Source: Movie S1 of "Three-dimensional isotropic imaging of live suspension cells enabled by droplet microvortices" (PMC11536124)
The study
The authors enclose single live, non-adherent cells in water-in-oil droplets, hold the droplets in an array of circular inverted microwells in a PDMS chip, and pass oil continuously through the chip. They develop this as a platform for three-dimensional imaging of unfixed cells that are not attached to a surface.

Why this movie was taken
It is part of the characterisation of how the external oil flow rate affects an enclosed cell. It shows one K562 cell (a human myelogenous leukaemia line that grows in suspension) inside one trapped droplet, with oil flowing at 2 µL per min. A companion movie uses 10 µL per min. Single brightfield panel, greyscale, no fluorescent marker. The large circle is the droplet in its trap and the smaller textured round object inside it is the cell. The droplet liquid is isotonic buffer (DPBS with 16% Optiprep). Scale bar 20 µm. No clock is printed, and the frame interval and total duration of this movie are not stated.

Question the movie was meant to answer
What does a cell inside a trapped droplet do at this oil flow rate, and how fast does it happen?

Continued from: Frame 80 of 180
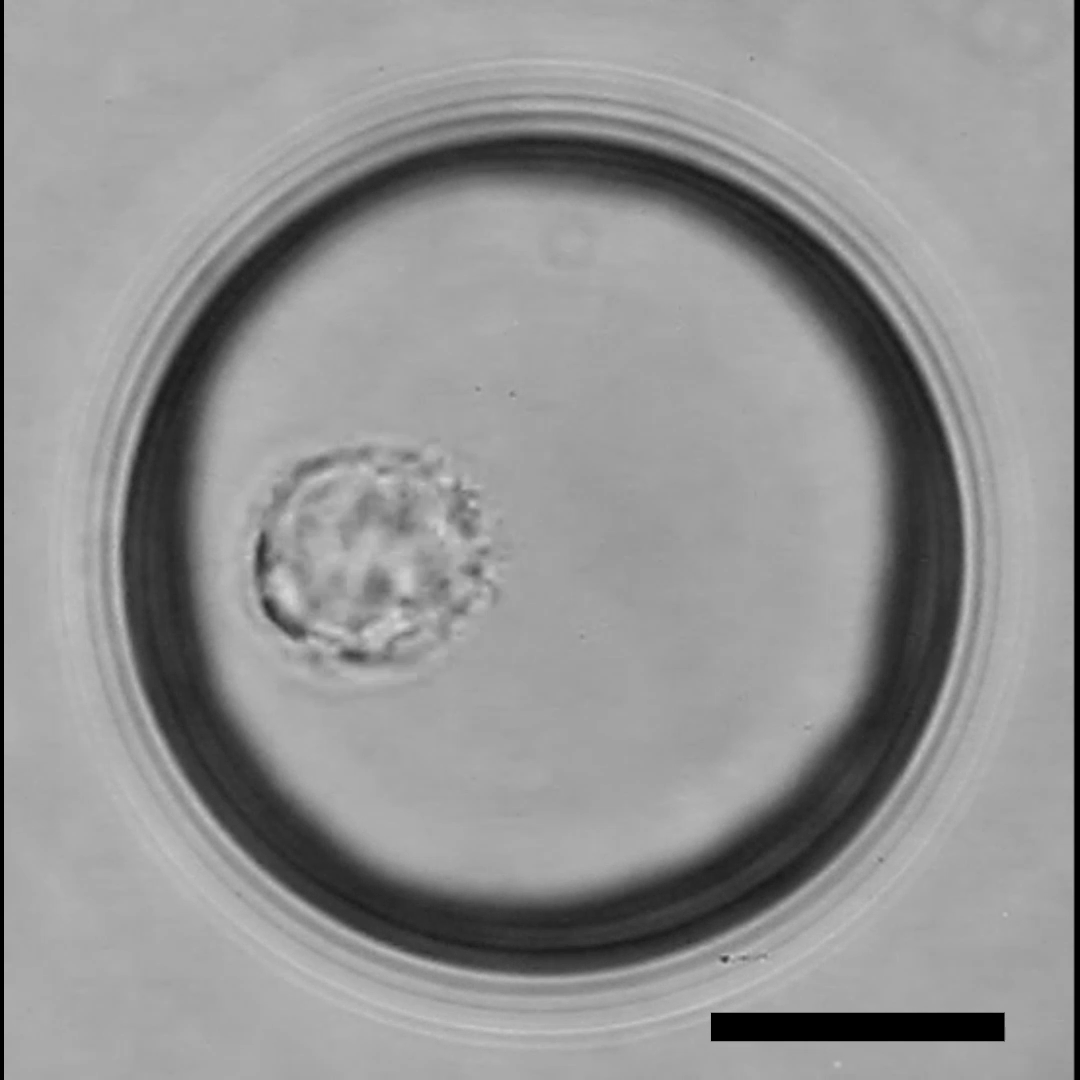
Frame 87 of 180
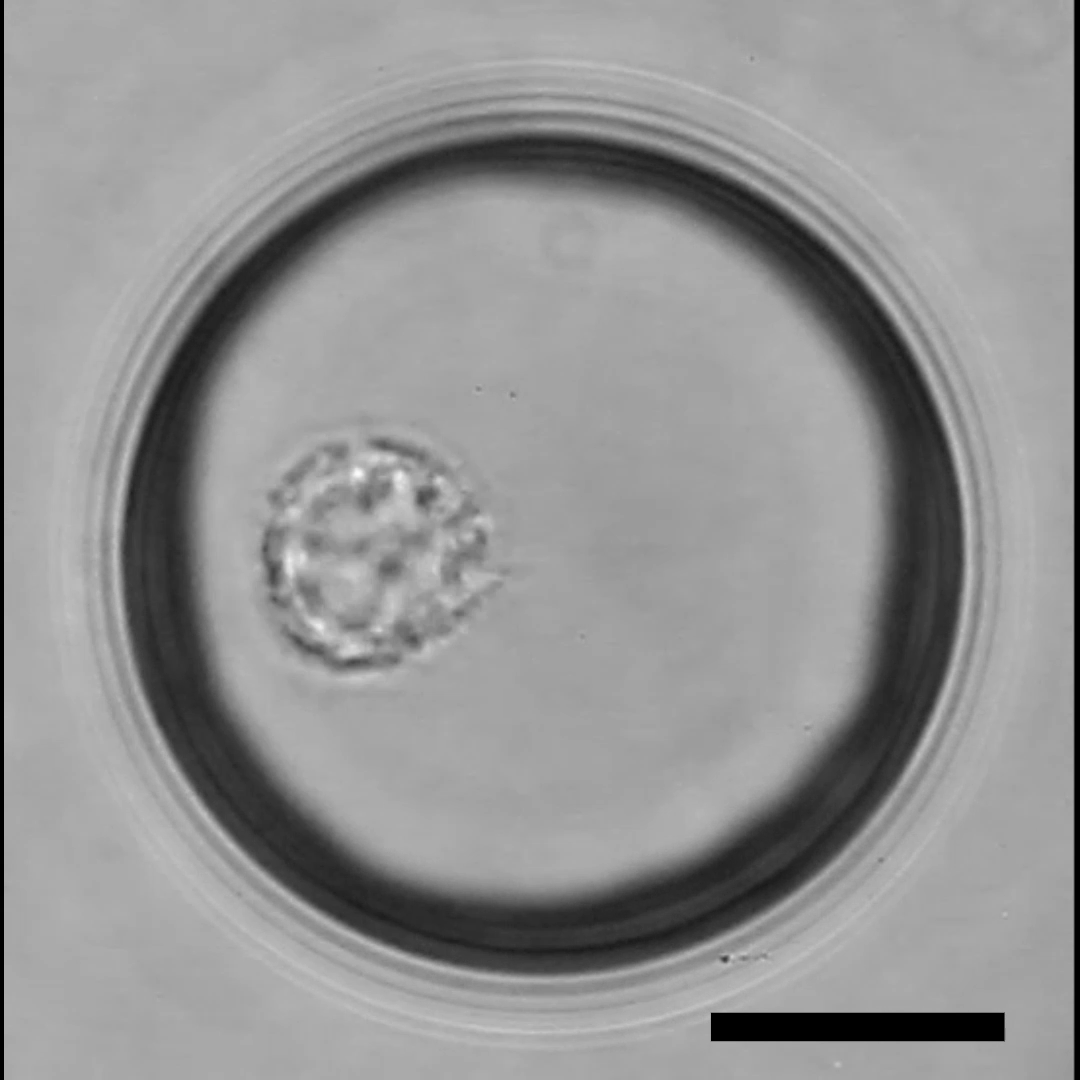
The cell keeps rolling in place, and its rough pole turns back into a tapered profile that marks a recurring orientation. A fine process extends from this pole into the buffer at frame 82, and by frame 87 the adjoining outline narrows to a point around it. The same tapered view appeared at frame 48, and the frames between, 82 to 87, match 43 to 48 in both outline and interior. The tip is therefore one lasting surface patch returning after a single turn of 39 frames rather than a fresh protrusion.

In the probable nucleus, the dark spot above the middle at frame 81 and the bar more than 2 µm lower at frame 82 appeared in the same order one turn earlier. The gap is too large for one structure at this rate, so they are probably separate. A bright granule near the edge-facing pole stays visible from frame 80 to about 86 and rises about 2 µm after frame 81. That is expected of a structure roughly 2 to 3 µm from the axis, on the opposite side of the cell from the descending spots. The cell's centre shifts less than about 0.5 µm.

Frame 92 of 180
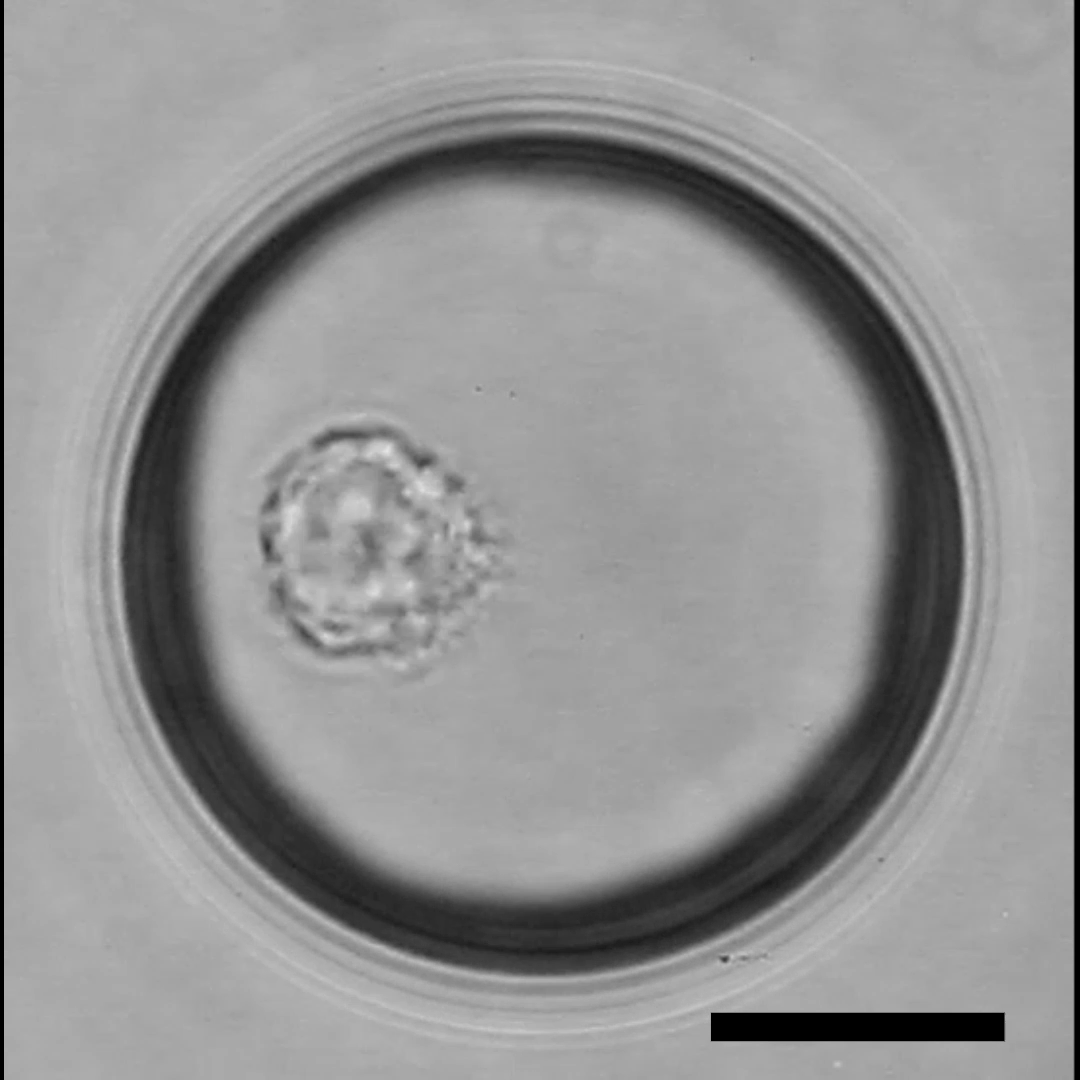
The cell is still rolling about the same axis, and its tapered end at frame 87 proves to be only one profile of an uneven, projection-covered pole. The point is still visible at frame 88, but from frame 89 it gives way to a broad, ragged fringe. From frame 90 to 92 this fringe extends onto the lower flank, which was smoother at frame 87. A patch of projections lying off-centre from the axis would do this as rotation carries it down to the cell's edge, matching the direction of the earlier descents. The same change followed the tapered view at frame 48, so the projections, probably microvilli or small ruffles, last at least one turn. Actin-driven remodelling could still alter their detail, since the match with the earlier turn is closest at frame 88 and looser by frame 92.

The smooth, probably nuclear region stays on the side nearest the droplet edge, so the cell keeps its polarity while rolling. Its centre shifts less than 1 µm.

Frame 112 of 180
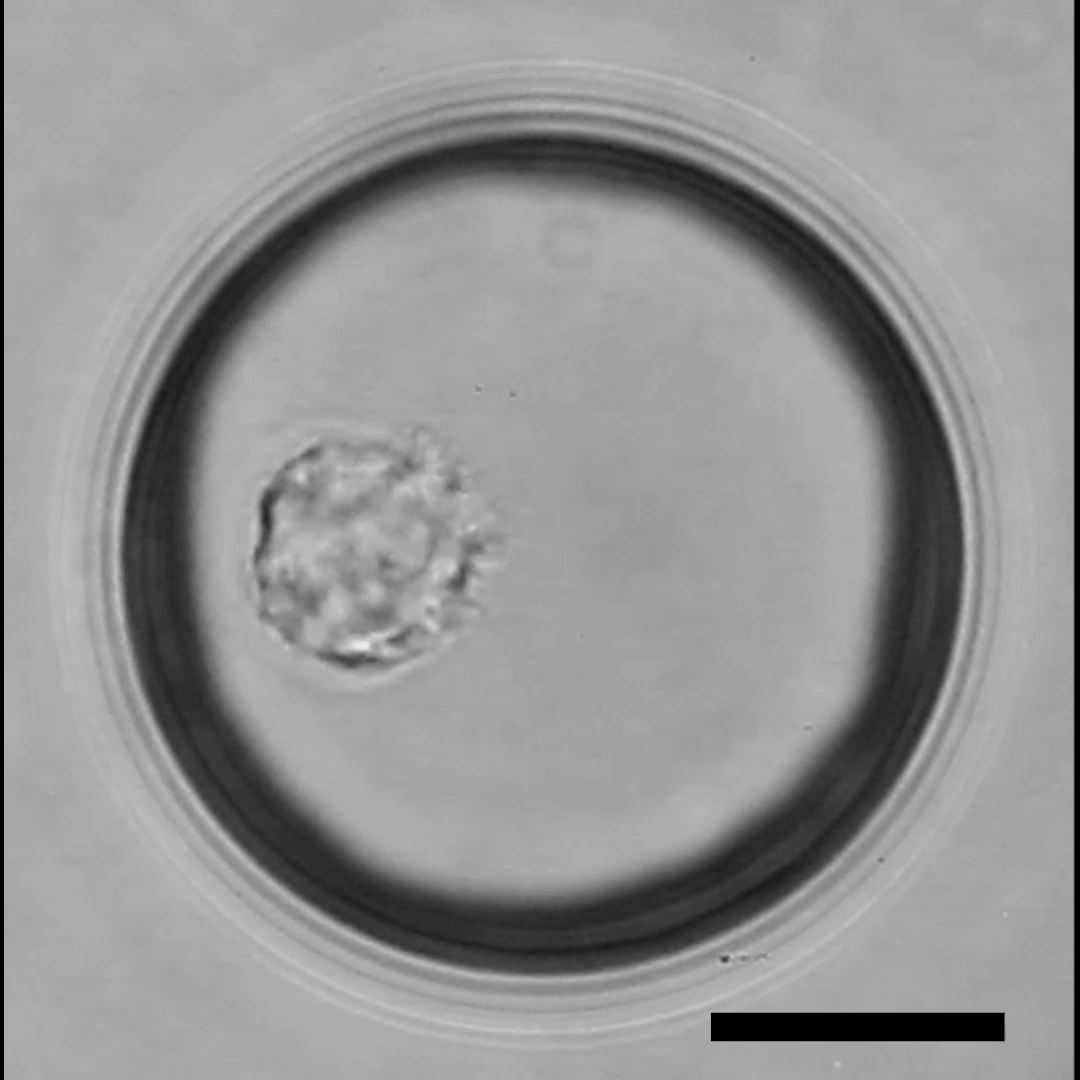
The cell keeps rolling about the axis from its rough pole toward the droplet edge, and its uneven coat of projections now shows half a turn directly. The ragged surface spreads onto the lower flank at frames 92 and 95, and a coarse, folded patch lies there at frames 99 and 102. By frame 105 this flank is smoother, and by frames 109 to 112 the fringe occupies the upper flank instead. One off-centre patch carried round the far side would take 19 to 20 frames to do this at the established 39 frames per turn, which fits. The dark spot in the probable nucleus also returns on time, at the middle at frame 108 and about 2 µm lower by frame 110, as at frames 69 and 71.

The edge-facing side carries one angular corner that slides from about 3 µm above the cell's centre at frame 99 to about 2 µm below it by frame 111, passing the pole as a fixed surface ridge would. The views around frames 94 and 95 match the previous turn less closely than the rest, which may reflect some local remodelling. The cell's centre swings about 1.5 µm, as in earlier turns, so it still spins without being carried away.

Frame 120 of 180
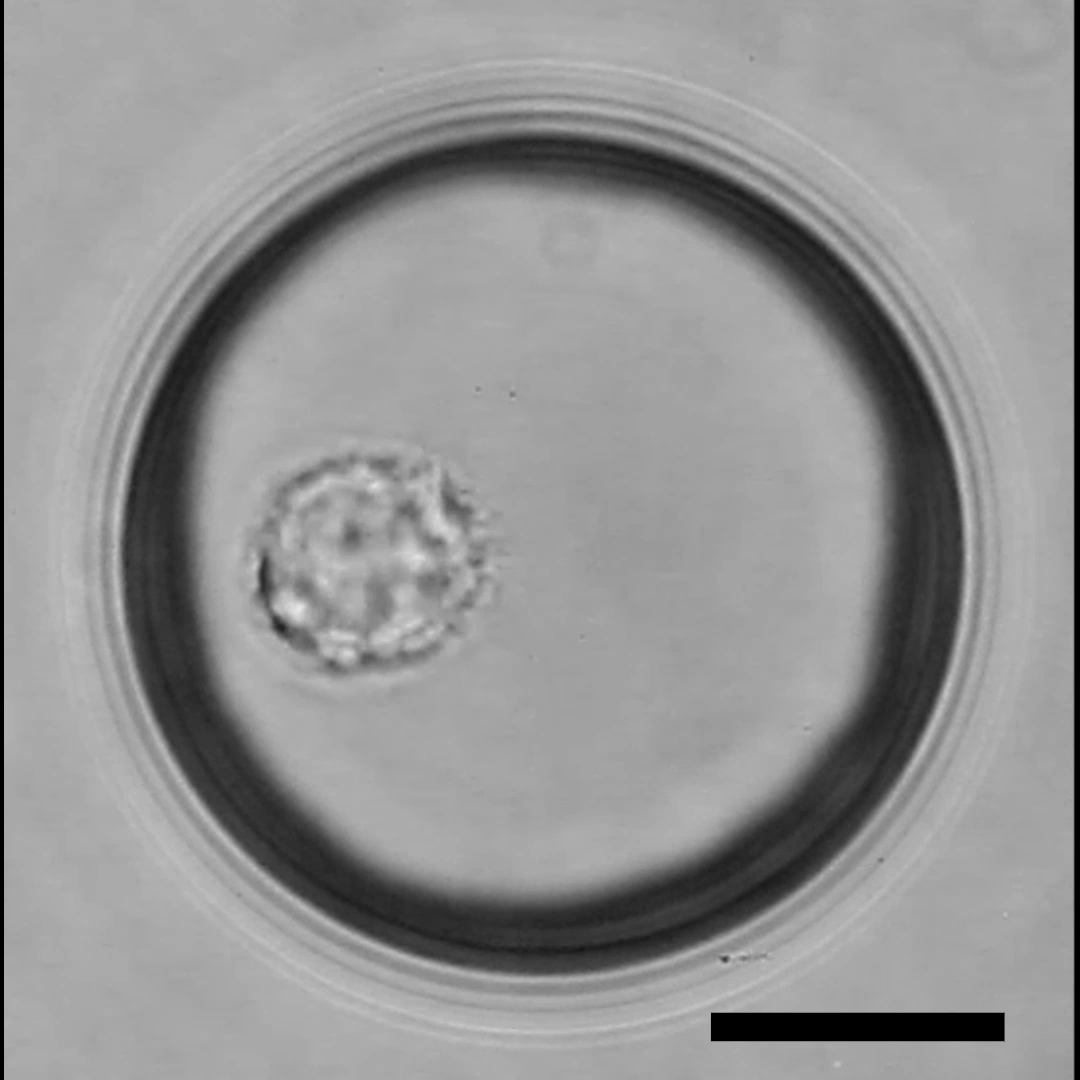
The cell completes its third full turn about its rough-pole axis, showing at frame 119 the face seen at frames 41 and 80. A curled fold notches the lower flank at frames 115 to 117, near the rough pole, and the outline has closed over by frame 120. The same fold stood there at frames 38 and 77, so it has lasted at least two turns. At frame 120 a dark spot, perhaps a nucleolus, sits just above the middle of the smooth interior, as at frames 42 and 81, and a bright granule has appeared near the edge-facing pole, as on both of those turns. All of these intervals are 39 frames, so the spin is steady.

The spiky pole still faces the droplet centre, with a crease beside it by frames 119 and 120 that is deeper than in the matching view at frame 80. The repeat is therefore not perfect: a surface fold has probably deepened slowly between turns, or the axis has tilted slightly and brought more of it into focus. The cell's centre shifts less than 1 µm, so it still spins far more than it travels.

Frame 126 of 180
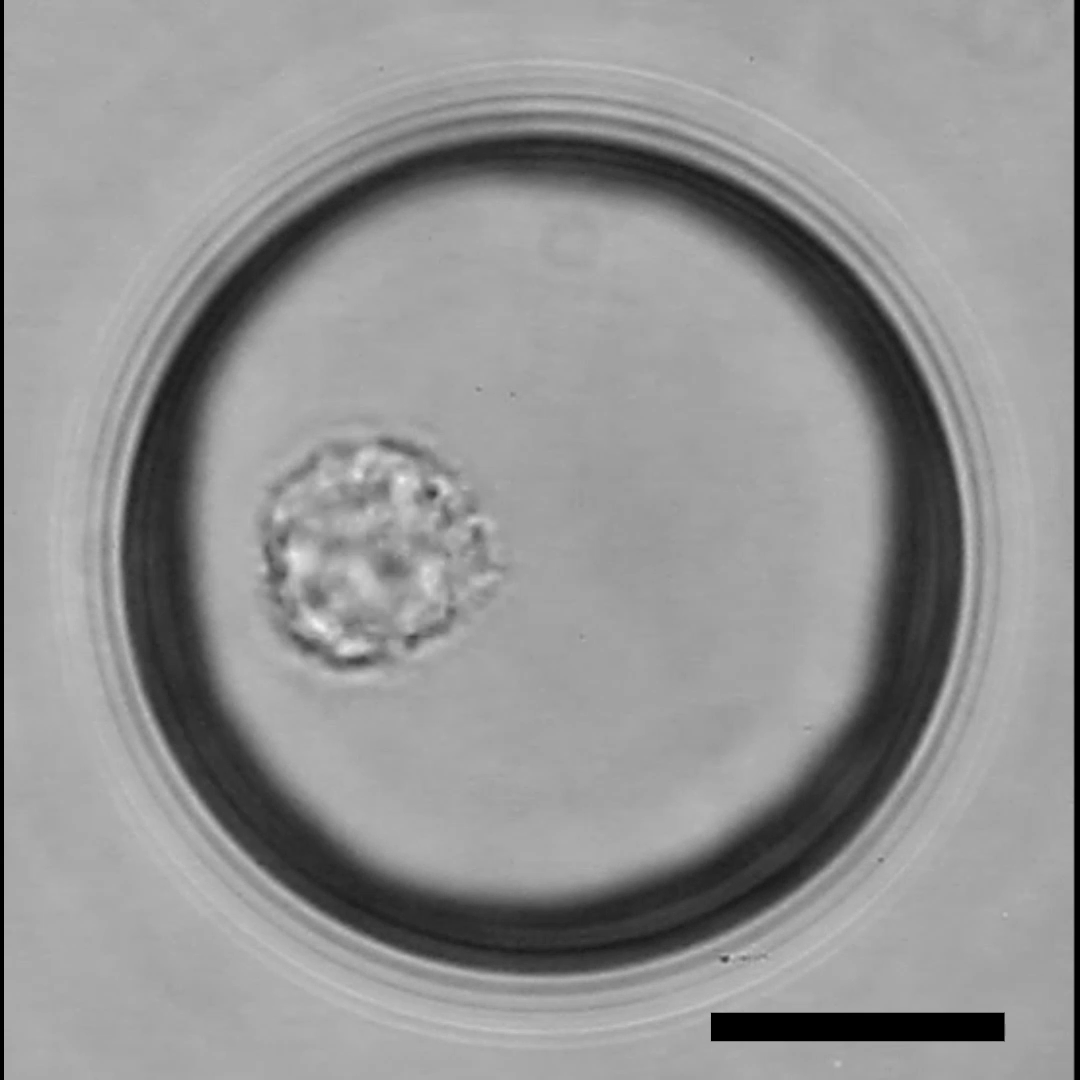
The cell keeps rolling about its rough-pole axis, and its landmarks recur in the same order 39 frames after they last appeared. The bright granule near the edge-facing pole rises from frame 120 to 126, about 2.5 µm relative to the cell's centre. Its counterpart rose about 2 µm between frames 81 and 86. At 9° per frame, this motion fits one granule about 3 µm from the axis on the opposite side from the descending spots, so its rise probably does not need axis wobble.

The rough pole puts out a fine process at frame 123 and tapers by frame 126, repeating frames 84 and 87. That return favours a lasting surface structure over fresh protrusion, although the internal pattern is not an exact match.

The crease beside this pole fades by frame 123 as a curved contour, perhaps the nuclear edge, appears in the edge-facing half. The cell's centre shifts only about 0.5–1 µm.

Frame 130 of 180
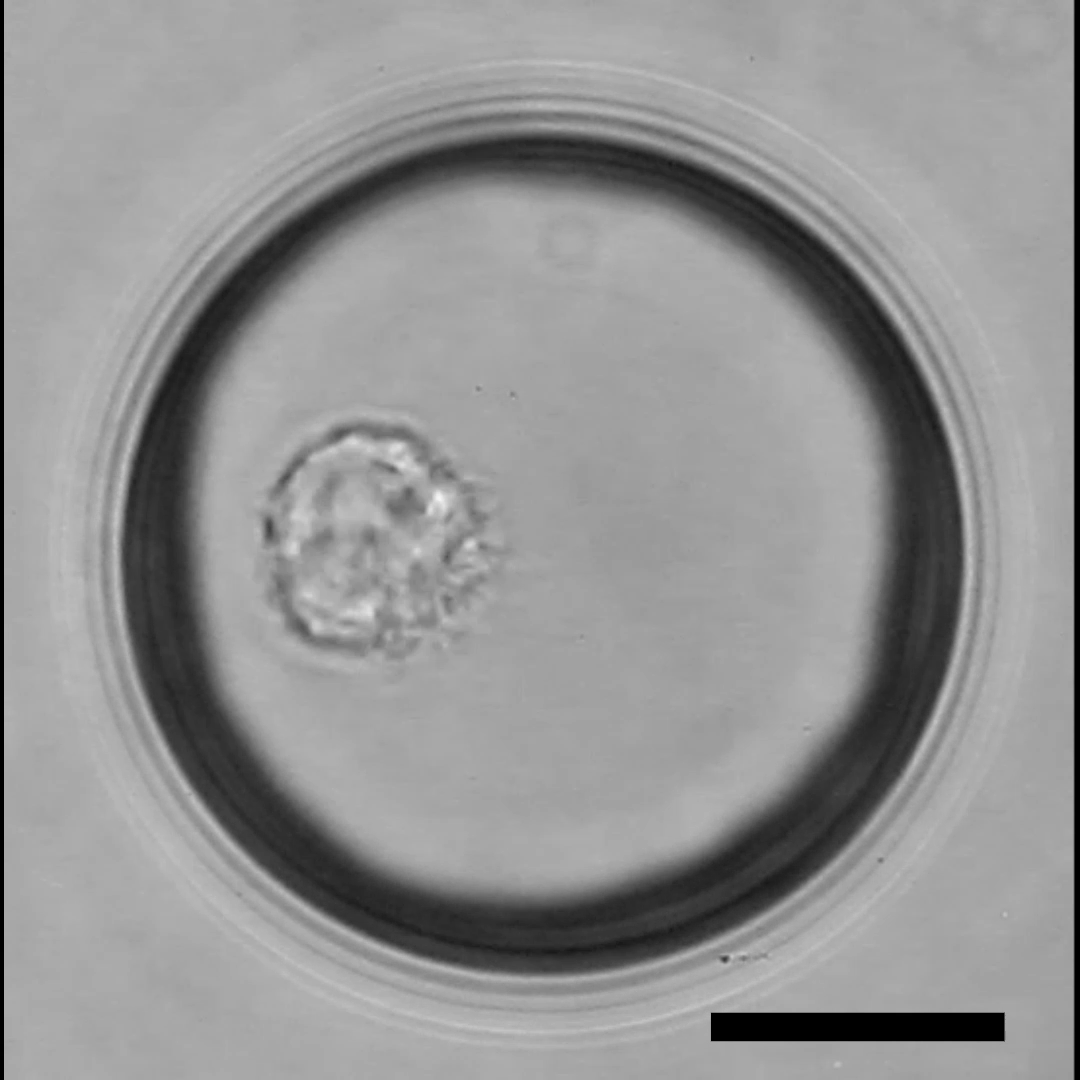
The cell keeps rolling about its rough-pole axis, and its coat of projections repeats a longer sequence on schedule, again at 39 frames per turn. The pole is still tapered at frame 127. It opens into a broad row of short spikes by frame 128, and by frames 129 to 130 this fringe spreads onto the lower flank, which was fairly smooth at frame 126. The same steps, in the same order, ran from frames 87 to 92. Fresh actin-driven protrusion would be unlikely to keep that timing, so these are probably lasting microvilli or ruffles on one off-centre patch that the turn carries to the cell's edge.

A dark spot in the edge-facing half rises between 1 and 2 µm relative to the cell's centre between frames 126 and 128, as expected of material on the side opposite the descending spots. By frame 130 a smooth, probably nuclear region fills much of the upper edge-facing half. The centre shifts about 1 µm, within the small swing it makes every turn.

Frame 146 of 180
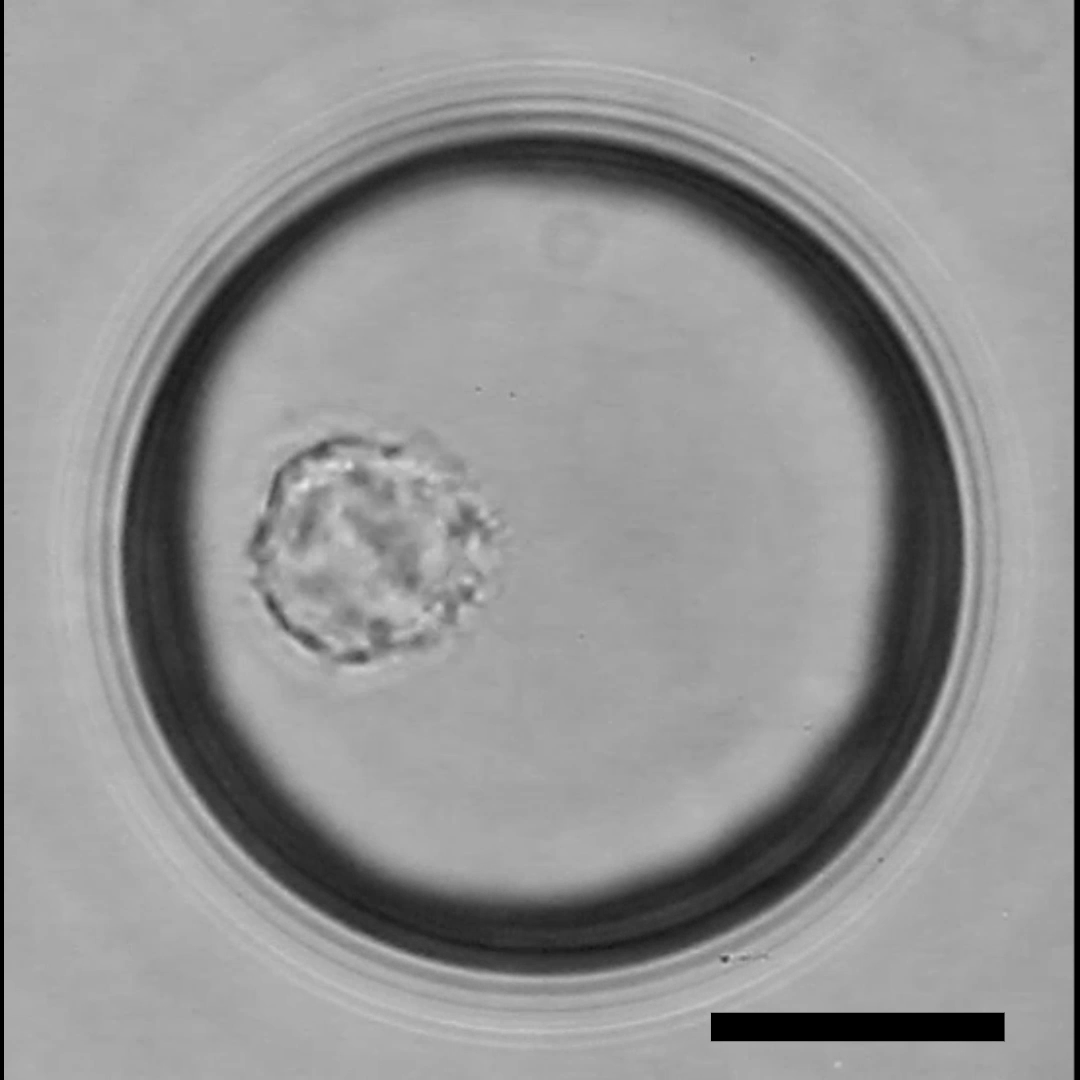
The cell keeps rolling about its rough-pole axis, and the sequence after frame 130 again follows the one seen about 40 frames earlier. The projections fringe the lower flank at frames 133 to 135, and a coarse fold lies there beside the rough pole at frames 138 to 141. That flank is smoother by frame 143, and by frame 146 a faint, out-of-focus fringe appears on the upper flank. Frames 92 to 109 showed the same order, so one lasting, off-centre patch carried to the far side is likelier than newly made projections.

The edge-facing side becomes angular at frame 141, as at frame 102. Its corner descends about 2.5 µm relative to the cell's centre by frame 146, probably because a surface fold is turning past this pole, though slight axis tilt could contribute. The nucleus-like interior is less distinct here. The cell's centre moves only about 1 µm, and no bleb forms, so its shape changes look more like changing views than injury.

